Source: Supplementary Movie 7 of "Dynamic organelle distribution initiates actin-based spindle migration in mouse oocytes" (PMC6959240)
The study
The authors film mouse oocytes in meiosis I and ask how the actin nucleator formin-2 (FMN2) contributes to the position of the meiotic spindle. They inject mRNAs for full-length or truncated FMN2 into oocytes and track the chromosomes.

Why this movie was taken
It belongs to a set of rescue experiments in oocytes from Fmn2 knockout (Fmn2−/−) mice. The text cites Movies 6 and 7 together for knockout oocytes injected with FMN2ΔSLD, a version lacking part of the N-terminal half. There is no individual legend, so it is unsure whether this file shows that injection or an uninjected knockout control. One oocyte fills a single panel: transmitted light in grey, with magenta most likely marking chromosomes, as elsewhere in the paper; the exact label is not stated for this movie. Confocal time-lapse, 109 frames; the printed clock runs from 00:00 to 03:00, read here as hours:minutes, so about 1.7 min per frame. No scale bar is visible in the first and last frames.

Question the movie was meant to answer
Does the position of the chromosomes within the oocyte change over time under this condition, and if so how far and in what direction?

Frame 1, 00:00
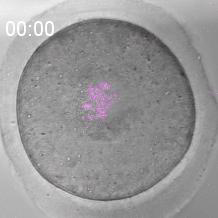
This mouse oocyte is in meiosis I, with its chromosomes still near the cell centre, so the journey that makes the division asymmetric has not visibly begun. The chromosomal signal, presumably a DNA or histone marker, forms one irregular, lobed cluster only slightly off-centre. It is not a tight, straight plate, which fits prometaphase bivalents still congressing, or a metaphase plate seen at a tilt. A smoother zone beside the chromosomes, bordered by darker granular cytoplasm, is probably the spindle region excluding organelles; microtubules are not labelled here. The cell is round within its zona pellucida, with no polar body or cortical bulge visible in this plane.

In wild-type oocytes, the acentrosomal spindle assembles centrally and then moves to the cortex, so that anaphase discards one chromosome set in a small polar body and the egg keeps its cytoplasmic stores. FMN2 nucleates the cytoplasmic actin that drives this movement; in knockout oocytes, spindles form but generally stay central. The paper proposes that FMN2 collects on organelles around the spindle, where actin assembly could initiate movement. The test is whether chromosomes migrate without full-length FMN2, either with the ΔSLD truncation or with none; this file does not tell us which.

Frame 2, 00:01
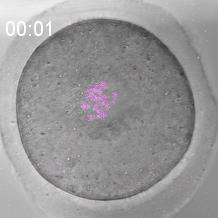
The chromosomes stay at their starting place over this first minute or two, with no net step toward any part of the cortex. The cluster keeps its slightly off-centre position and its outlying lobes, and the small differences in its outline are within what bivalents jostling on kinetochore microtubules, or noise in a weak signal, could produce. This neither confirms nor rules out prometaphase.

The surrounding cytoplasm is just as still: almost every granule and vesicle keeps its place to within about half a percent of the cell diameter, and the flicker in their contrast is no more than image noise would give. No stream is carrying the spindle, and active stirring is too weak to show over one interval. In other work, FMN2-mutant mouse oocytes stir their cytoplasm significantly less than controls [PMC9424315], so stillness fits weak FMN2 activity, but a single interval cannot establish it. Wild-type migration takes hours, so it is also too early to call migration failed.

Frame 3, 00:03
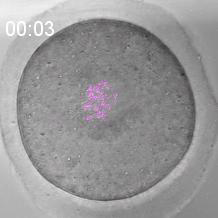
The chromosomes still hold their place, so no migration has begun by three minutes. The cluster keeps the same overall extent and orientation, with clumps along one side and a faint outlier on the other; its more broken-up look comes with a patchier, noisier signal and is not good evidence that bivalents have separated.

The cytoplasm helps interpret this stillness. Several dark granules and a vesicle pair between the chromosomes and the cortex remain almost where they were, while a few neighbours fade or appear, as they would by moving slightly through the focal plane. Bulk streaming would have carried neighbouring granules together, so none is evident here. The darker granular zone beside the chromosomes also persists, suggesting that organelles around the presumed spindle have not rearranged noticeably. Whether a directional push is absent or simply too slow to detect remains open.

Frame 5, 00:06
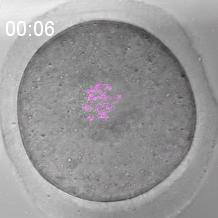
The chromosomes still have not migrated: by 00:06 the cluster has shifted only slightly, and the cell margin and scattered granules shifted about as much in the same direction. The whole oocyte has drifted within its zona or the field, so chromosome movement must be judged relative to the cell rather than the image.

Within the cluster, the outlier on the side facing the smoother zone has stayed apart in successive frames and now stands out a little more clearly. That makes it more likely to be a real bivalent, or a pair, than noise. An unaligned bivalent would favour prometaphase, with kinetochore microtubules still gathering the chromosomes, though a tilted plate remains possible. The gap now separating the upper and lower clumps changes from frame to frame in this blocky signal, so it does not show anaphase. The darker granular zone persists beside the presumed spindle, with no sign of organelles massing on one side to push it.

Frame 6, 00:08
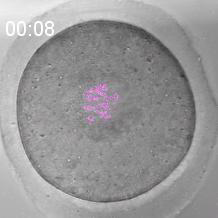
The chromosomes are still not migrating: at 00:08 the cluster sits where it was relative to the cell margin and to landmark granules, such as a dark granule and a bright vesicle in the nearby cytoplasm. The gap between its upper and lower clumps has partly closed, which supports reading that gap as bivalent jostling or patchy signal rather than separation. The outlier is still recognisable but now appears joined to the main mass. It could be congressing, but a shift this small is within the frame-to-frame flicker.

Darker granular cytoplasm still borders the chromosome region, most clearly as a rounded edge below it. This fits organelles gathered around a spindle that excludes them, though neither is labelled. The rim has not visibly moved toward the cortex, so spindle and surrounding organelles are probably holding position together. Distant vesicles mostly stay put, with a few coming into or out of focus, so there is still no sign of streaming.

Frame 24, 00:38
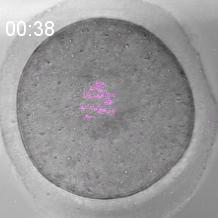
The chromosomes have still not migrated half an hour later. Since 00:08 the cluster, the cell margin and the landmark granules have all shifted by about the same small amount in the same direction, so the whole oocyte drifted and the spindle gained little or no ground on the cortex. The darker granular zone bordering the presumed spindle moved with them, with no clear build-up on one side.

Within the cluster, the outlier no longer stands apart, and this holds over several frames. It has probably drawn into the main mass, as kinetochore microtubules would do during congression, though turning or leaving focus could look the same. The horizontal bands are partly compression, and no separating sets indicate anaphase.

Several dark granules and bright vesicles remain recognisable in nearly the same places within the cell, implying weak cytoplasmic mixing. In other studies, losing FMN2 sharply reduces actin-driven vesicle movement, so this fits impaired FMN2 function, but it cannot separate ΔSLD from an uninjected knockout.

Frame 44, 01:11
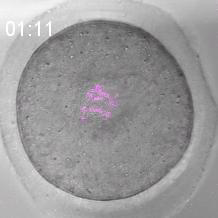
The spindle is still stalled near the cell centre at 01:11. The chromosome cluster, cell margin and landmark granules have moved by nearly the same small amount in the same direction, so this is another drift of the whole oocyte, with no measurable approach to the cortex. The darker granular zone bordering the presumed spindle moved with them and has not visibly thickened on one side.

The chromosomes loosened in place during this half hour. From about 00:45 to 00:53 a clump stood apart at the upper edge beside the smoother zone, then it rejoined the mass or left focus. Side lobes toward that zone and two small clumps on the opposite lower edge recurred across many frames, with a gap opening between them around 00:53. The earlier outlier may therefore not have congressed for good; it may only have turned or left focus. The upper mass and lower band are not moving apart, which argues against anaphase. Bivalents spread around a prometaphase spindle, or a tilted plate, both fit.

More than four-fifths of the granules and vesicles have kept their neighbours for half an hour, so cytoplasmic mixing remains weak, consistent with poor FMN2 activity.

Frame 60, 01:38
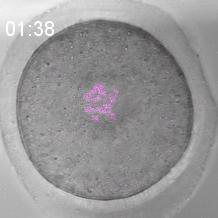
The spindle remains parked near the cell centre at 01:38. This time the cell margin and the landmark granules near the cortex have barely moved, so the lack of chromosome displacement can be read almost directly, without correcting for drift.

The chromosomes have rearranged in place: the lower band no longer reaches as far toward the nearer cortex, and two small clumps now hang beneath it, recurring over several minutes. Bivalents are probably being repositioned by kinetochore microtubules, or the spindle has turned slightly. The cleft has partly filled, again arguing against anaphase, but the cluster is still not a clean plate.

Darker cytoplasm borders the chromosome region both above and below, without a clear build-up on one side. If this is organelle-rich material, it offers no obvious sign of a one-sided push. A dark granule near the chromosomes has shifted slightly while others kept their places, so local motion persists without visible streaming.

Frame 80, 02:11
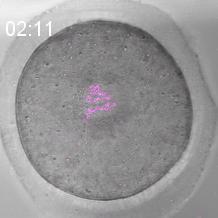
The spindle is still held near the cell centre at 02:11, more than two hours into the movie. The chromosome cluster shows no net movement beyond the slight shift shared by the cell margin and landmark granules, so it has gained no measurable ground on any part of the cortex.

The chromosomes have been rearranged within that fixed position. The upper side lobe and one of the two lower clumps are no longer distinct, leaving a tapered mass with a single tail on its lower edge that recurs over several minutes. Bivalents have probably shifted on kinetochore microtubules, or the spindle has turned. The striped gaps are largely compression and do not show separating chromosome sets.

A paler strip now lies between the lower chromosomes and the darker cytoplasm, possibly spindle that excludes organelles. If that dark material is organelle-rich, its presence is not producing net transport. One granule has moved more than its neighbours, so local motion continues without visible streaming.

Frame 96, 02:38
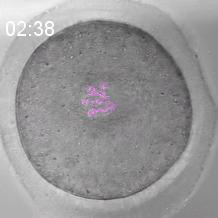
The spindle stays held near the cell centre at 02:38. The cell margin and several landmark granules on different sides of the oocyte have hardly moved, and the chromosome cluster has no net displacement against them, so neither spindle nor surrounding cytoplasm is being carried toward the cortex.

The chromosomes continue to rearrange locally. The tapered top has broadened into two lobes over several minutes, and a small clump now projects from the side nearer the cortex. The lower tail is gone; a faint spot lingered near its tip for some minutes and then faded, perhaps a bivalent rejoining the mass or leaving focus. Lobes that come and go like this fit a slowly turning spindle or bivalents moving on kinetochore microtubules better than steady congression, and no two sets are separating.

The darker cytoplasm below the chromosomes keeps essentially the same contrast and breadth as at 02:11. If it is organelle-rich, the organelles are staying around the presumed spindle while the bivalents rearrange inside, without producing net transport.

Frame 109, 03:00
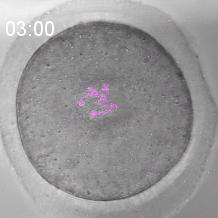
The spindle ends the movie still held near the cell centre: after three hours, the chromosome mass as a whole has moved little beyond the slight drift it shares with the cell margin and landmark granules, and its centre lies about 6% of the cell diameter from the cell centre, as at the start. The chromosomes have spread in place. The clump on the side nearer the cortex moved outward from its neighbours and has stood apart since about 02:42, apart from faint, passing links, leaving a paler gap within a loose, open ring. That could be a bivalent pushed outward on the spindle, or a belt or plate of chromosomes seen partly end-on; in other mouse oocytes, prometaphase chromosomes gather in such a belt around the rim of the future spindle equator [PMC12457643]. No second chromosome set or polar body is visible, so anaphase is not evident.

Darker cytoplasm still flanks the chromosomes at much the same contrast, although its outer part has drawn in slightly beside the smoother zone. The stall fits insufficient FMN2-driven actin force, but cannot distinguish ΔSLD from an uninjected knockout, or rule out later migration.

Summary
In meiosis I, a mouse oocyte normally moves its central spindle to the cortex so that it can discard one chromosome set in a small polar body. FMN2-nucleated actin is needed for the force. In this oocyte, from the Fmn2−/− rescue set, the spindle apparently stalls: the chromosomes start slightly off-centre at 00:00 and stay there until 03:00. The kymograph shows their signal as a nearly level band throughout. Small shifts at 00:06, 00:38 and 01:11 were shared with the cell margin and granules, so they were drift of the whole oocyte.

The chromosomes rearranged in place. A side lobe merged into the mass by 00:38, a clump stood apart again at about 00:45–00:53, the mass tapered by 02:11, and from about 02:42 an outlying clump left a loose, open ring. No chromosome sets separated and no polar body appeared. Darker, probably organelle-rich cytoplasm flanked the presumed spindle throughout at nearly constant contrast, with no clear one-sided build-up. The cytoplasm was strikingly still: over 30 minutes about 86% of tracked dark granules kept their place to within about 1% of the cell diameter. Insufficient FMN2-driven force would explain both the stall and the stillness; in other work, FMN2-mutant oocytes stir their cytoplasm less than controls [PMC9424315].

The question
The chromosomes show no directed movement in this plane. Their centre lies about 6% of the cell diameter from the cell centre at both the start and the end, and wanders by only 1–2% in between, partly through changes in cluster shape. The frames at 00:00, 00:38, 02:11 and 03:00 show this, and the kymograph supports it along one axis; the late outward clump is local spreading. For comparison, in another oocyte from this paper (Movie 5) the chromosomes went from about 5% to 22% off-centre in the same three hours. The movie answers the positional question clearly for three hours in this plane, but the FMN2 question only partly. It does not reveal whether ΔSLD was injected, includes no wild-type comparison of its own, and cannot exclude movement in depth or later migration.

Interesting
The chromosomes spread into a loose, open ring by 02:42–03:00 without leaving the centre, after briefly loosening around 00:53. This could be a prometaphase belt seen as the spindle turns, or poor congression. I am confident of the shape change but not of its cause; three-dimensional imaging of microtubules and kinetochores would separate these.

The darker cytoplasm does not simply follow the chromosomes. Between about 01:50 and 02:10 the lower chromosome margin retreated locally by 2–3% of the cell diameter while the inner edge of the darker zone held, opening a paler strip. Spindle microtubules may keep organelles out of that strip. Confidence is moderate for the strip and low for its cause, since focus could contribute; labelling mitochondria or ER with microtubules, then briefly depolymerising either microtubules or actin, would test it.

Granules keep their neighbours far longer here than in other oocytes of the set. Over 30 minutes only about 17% kept their place in Movie 5, where the chromosomes migrate. About 20% did in Movie 6, where the chromosomes stayed near the centre, so a spindle can fail to migrate in a well-stirred cytoplasm. Movies 6 and 7 may therefore differ in how much actin-driven stirring they retain, as a partly active truncation and an uninjected knockout might, but this is a guess. I am confident of the stillness and less so of the comparison, because Movie 6 was imaged differently; particle tracking in wild-type, knockout and ΔSLD oocytes under one microscope, with and without nocodazole or cytochalasin, would settle it.

